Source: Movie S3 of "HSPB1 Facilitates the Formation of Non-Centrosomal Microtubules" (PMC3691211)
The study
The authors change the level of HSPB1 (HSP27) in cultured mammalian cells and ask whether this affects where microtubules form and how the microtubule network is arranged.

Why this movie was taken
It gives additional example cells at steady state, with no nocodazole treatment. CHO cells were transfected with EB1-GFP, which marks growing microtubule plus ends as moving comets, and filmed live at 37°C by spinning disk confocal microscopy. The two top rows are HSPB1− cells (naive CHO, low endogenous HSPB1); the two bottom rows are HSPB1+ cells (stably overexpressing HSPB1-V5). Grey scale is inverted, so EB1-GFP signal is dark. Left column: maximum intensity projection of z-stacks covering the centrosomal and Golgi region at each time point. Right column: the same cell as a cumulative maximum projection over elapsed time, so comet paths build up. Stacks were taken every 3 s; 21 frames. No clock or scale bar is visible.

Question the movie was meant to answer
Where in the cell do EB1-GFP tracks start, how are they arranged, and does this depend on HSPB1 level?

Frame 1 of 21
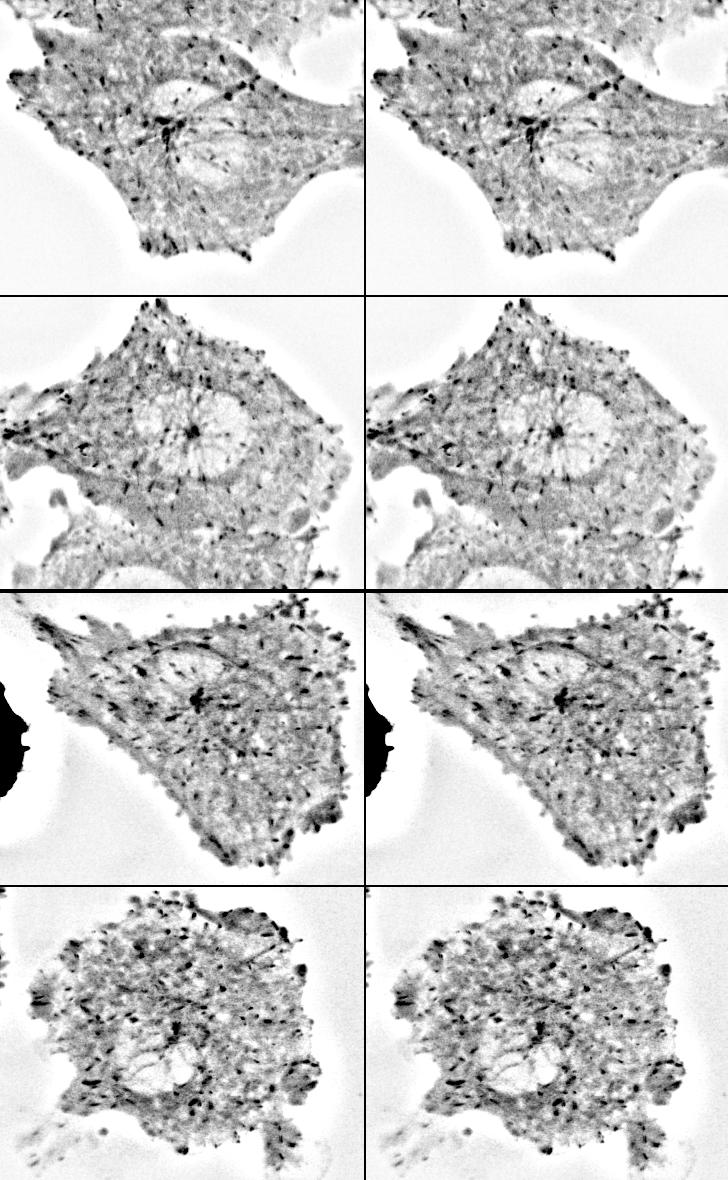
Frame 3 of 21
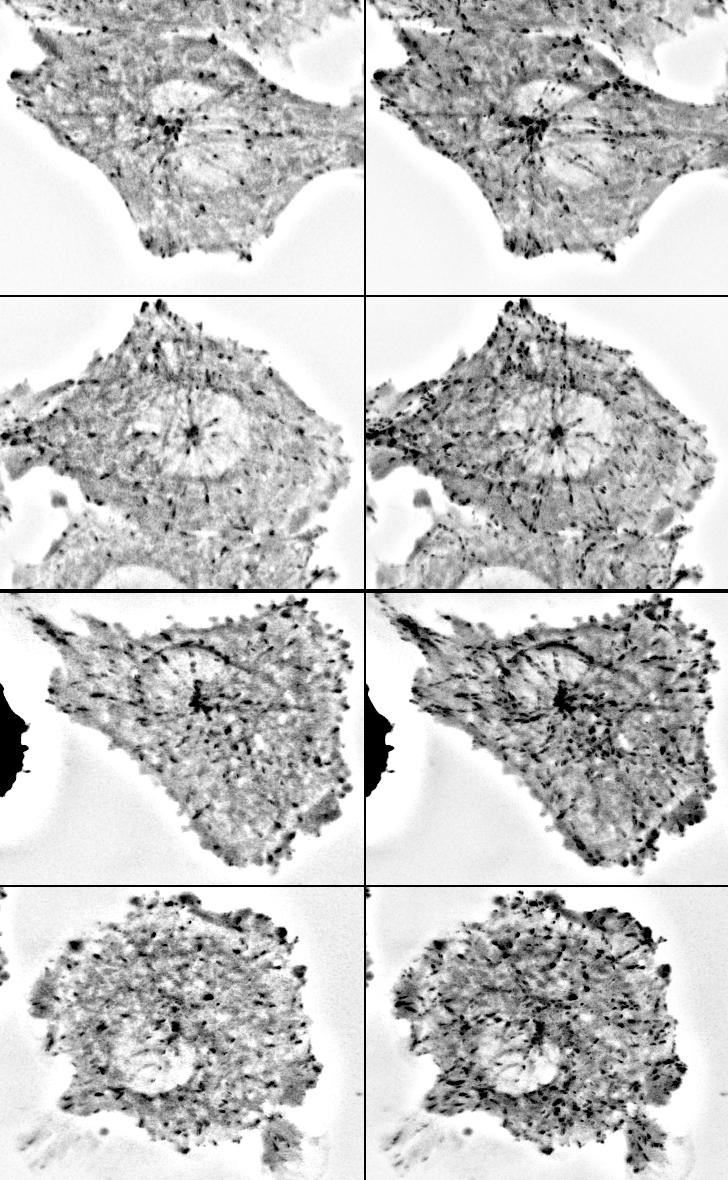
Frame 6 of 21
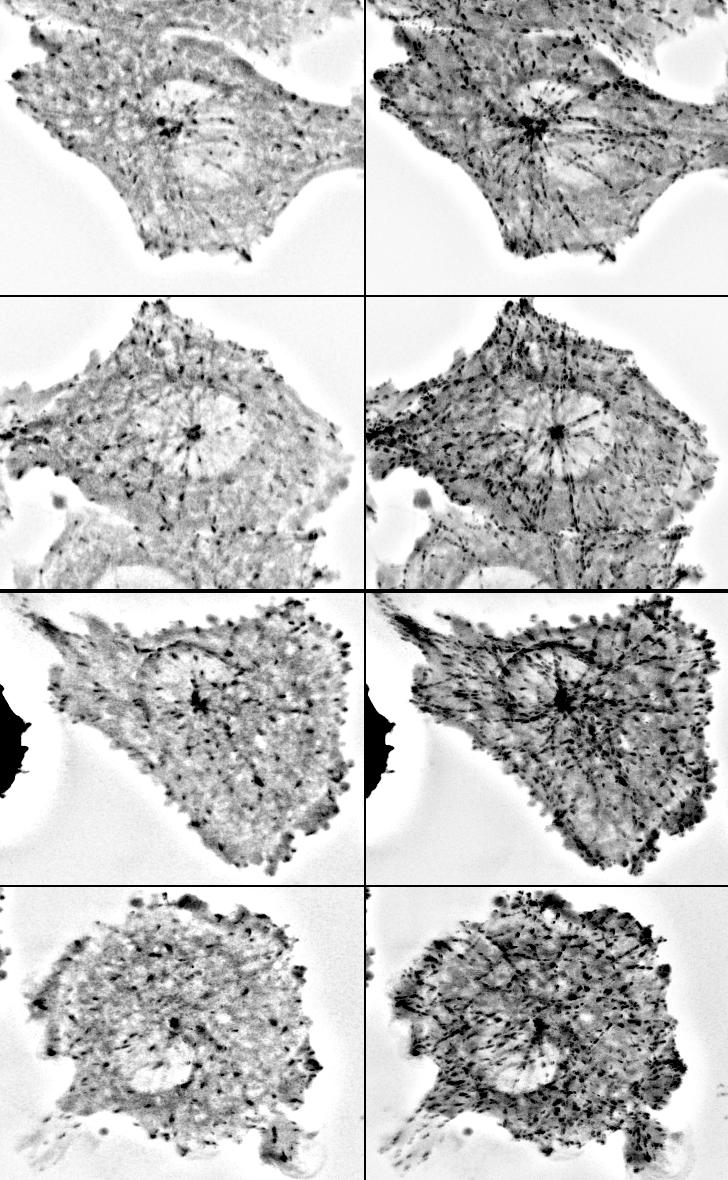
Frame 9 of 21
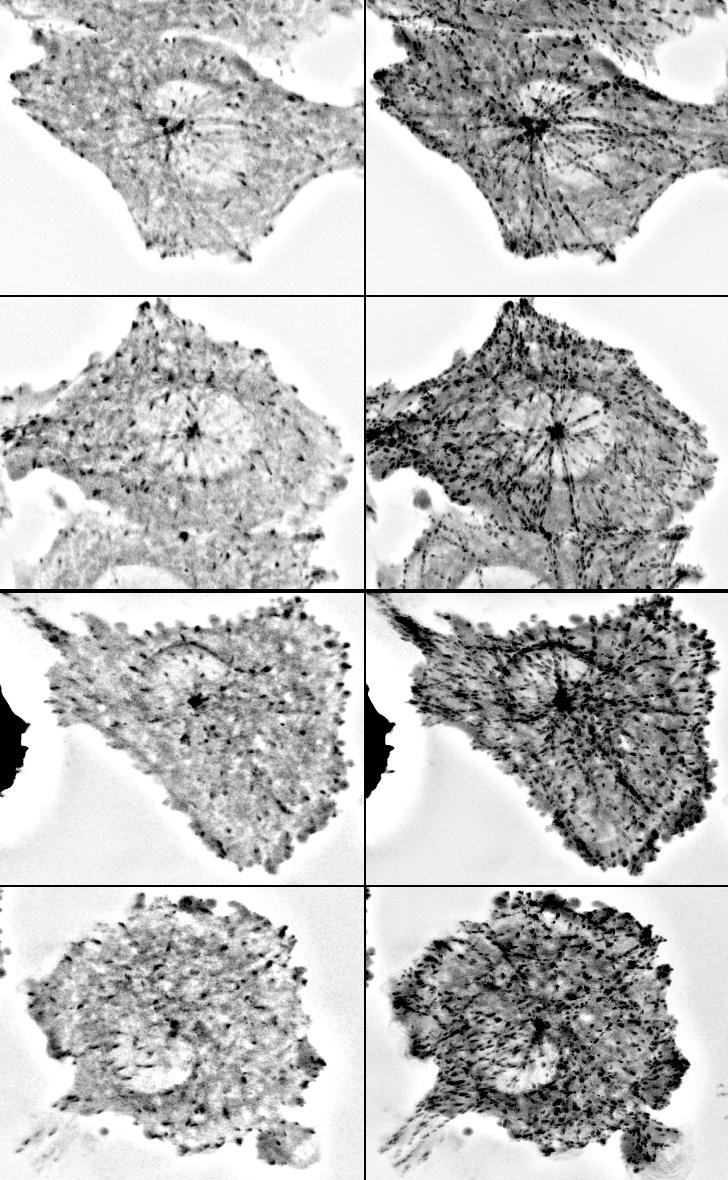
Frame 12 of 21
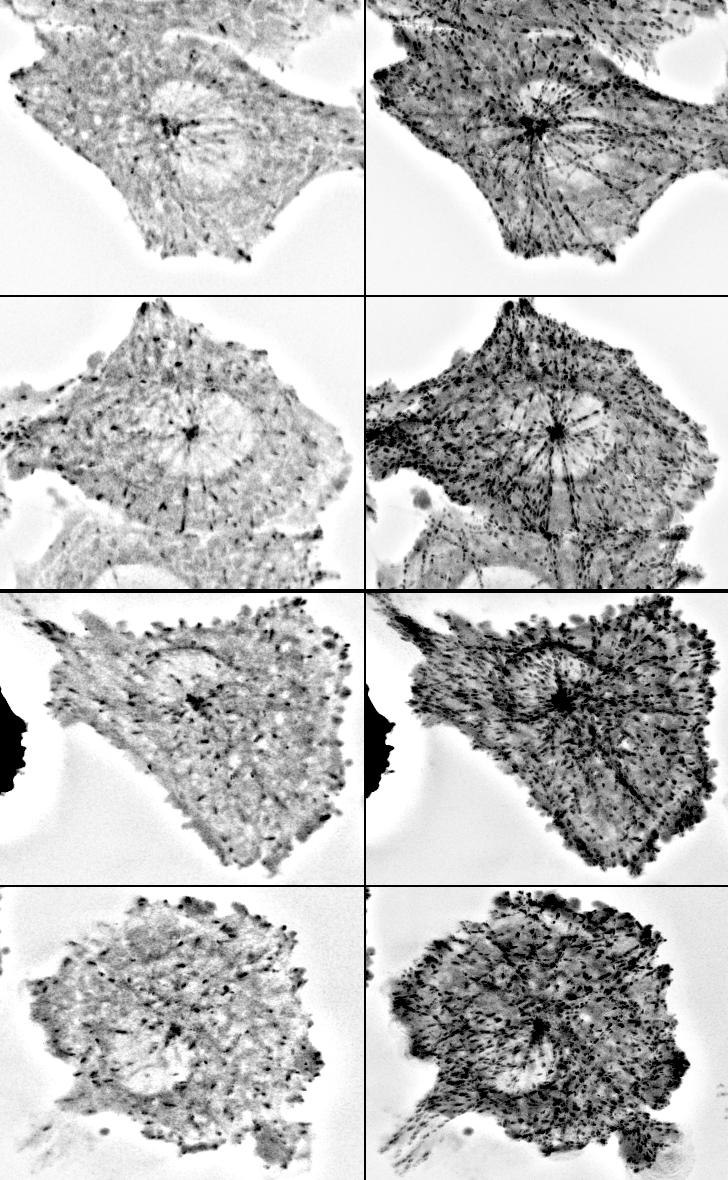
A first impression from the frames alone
A continuous EB1-GFP arc follows the nuclear edge for the whole minute and outlasts the comets on it. Seen: the live panel shows a thin curved line along the nuclear edge in every frame. It stays continuous when comets on it thin (about frames 10-13), and strong signal reappears at one end late in the movie. Known: EB1 prefers growing tips, so a lasting continuous line is not ordinary comet behaviour; it requires lattice binding, a tight bundle, or near-continuous regrowth on one path. Inference: a stable, perhaps bundled or modified, perinuclear microtubule set could template new growth or brace the nucleus. My notes record a heavier arc in the HSPB1+ cell of Movie S2, so a link to HSPB1 level is worth testing, though so few cells cannot establish one.

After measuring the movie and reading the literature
Lasting microtubule arc hugging the cell nucleus
In one cell with extra HSPB1, a thin curved line at the edge of the nucleus stays labelled for the whole minute while growing microtubule tips come and go; it is probably an ordinary bundle of microtubules faintly coated by the tip marker, since similar arcs appear in the paper's own tubulin images at both low and high HSPB1.

Three tests that would settle this cannot be run on the movies: tubulin imaging of the same cells, matching for EB1-GFP level, and drug treatment of the arc. What follows separates what is seen from what is inferred.

Seen: EB1 normally marks only growing microtubule tips, yet in one HSPB1+ cell of Movie S3 a thin arc, roughly 13-17 um long, stays labelled along the nuclear edge opposite the centrosome. Followed frame by frame, it stood above both flanks on 88-100% of its length in 21 of 21 frames. The same procedure in nearby cytoplasm found only weaker, broken lines. Its median brightness holds while the cell bleaches slightly, although its weakest parts thin late.

Inferred: the likeliest structure is a microtubule bundle bent around the nucleus and faintly coated with EB1-GFP. Comets appear over a smoother floor. In frames 9-11 the right end leaves the nuclear outline and hooks into cytoplasm, which a filament can do. The HSPB1+ cell of Movie S2 has a stronger, forked ring. The main rival is an optical edge effect: a nocodazole-treated cell in Movie S1 also has a continuous rim, about half the arc's height in grey levels and broader. Because contrast and z-range differ between movies, that comparison is suggestive only. Continuous regrowth may also contribute.

The HSPB1 link is not supported. Strong arcs score in 2 of 3 HSPB1+ and 0 of 4 HSPB1- steady-state cells, too few to conclude anything, and a looser score placed one HSPB1- cell close behind. By eye, the paper's tubulin staining shows curved perinuclear bundles in at least one cell of each line, and the authors report no HSPB1 effect on microtubule dynamics. Stability, modification, templating and nuclear bracing are untested.

The paper prints this arc in Fig. S7 and the Movie S2 ring in Fig. 4A without comment; the text I read does not discuss it. Lattice coating by abundant EB1-GFP is published for HeLa cells, and stable bundles around nuclei for fly epithelium. This is a new example of known behaviour.

A side point: the '0 sec' panel for this cell in Fig. S7 matches the last movie frame. Comets move outward in movie order, so the label appears wrong.

A decisive test would co-image tubulin and acetylated tubulin in expression-matched cells and score arcs blind.

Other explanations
1. Near-continuous regrowth on one path (about 12%). For: comets run on the arc. Against: at 3 s sampling they appear as dark spots over a smoother floor. May add to the signal.
2. Cytoplasm seen edge-on, membrane, or projection/deconvolution overshoot (about 13%). For: the nocodazole-treated HSPB1+ cell of S1 has a continuous rim, about 52 grey levels above outer cytoplasm against about 100 for the arc, only a two-fold difference in absolute terms. Against: as a fraction of cytoplasm it is 0.12-0.36 against 1.38, it is broader, and it does not leave the nuclear outline. The fraction depends on each movie's contrast setting and z-range, so this comparison is not decisive.
3. HSPB1-dependent stabilisation (about 5%). For: strong arcs in 2 of 3 HSPB1+ and 0 of 4 HSPB1- steady-state cells; best-arc scores 1.64 and 1.41, others 0.95-1.10. Against: Fisher's exact test on 2/3 against 0/4 gives p = 0.14; the other HSPB1+ cell of S3 scores 1.04; a looser rim score put an HSPB1- cell close to the arc cell (longest run 122 against 139 degrees, a check, inflated by its centrosome); tubulin arcs occur in both lines; the authors report no HSPB1 effect on dynamics.
4. Drift, repeated frames, bleaching, saturation: do not explain the line.

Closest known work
Nearest opened: PMC3520847 (passages). Overexpressed EB1-GFP in HeLa lies along the entire microtubule lattice. Same labelling behaviour; differs in being cell-wide at high expression rather than one perinuclear arc.
PMC12697561 (passages): non-centrosomal microtubule bundles wrap nuclei in Drosophila epithelium, acetylated and colchicine-resistant. Same kind of structure; different organism, shown with tubulin.
PMC3691211 (source, opened): the same arc, printed but not described.
PMC2761489 and PMC7725499: seen in search only, not opened.
What is left as new: only the description of one arc (two with Movie S2) lasting a minute in EB1-GFP. My searches showed no paper linking such an arc to HSPB1, but they match titles and abstracts only.

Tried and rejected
- Fixed-path measurement: apparent late fade (core 105 at frame 21), mainly because the arc moves inward; tracking restored the median but not fully the weakest tenth.
- Whole-rim automatic score: gave the bilobed HSPB1- cell a long run (122 degrees) because of its centrosome; replaced by arc scoring with cytoplasmic controls.
- Reversed movie, suspected from the Fig. S7 mismatch: rejected, comets move outward and signal bleaches in movie order.
- Comet direction along the arc: correlations too weak to use.
- Microtubule number from brightness: not possible with contrast-set projections.

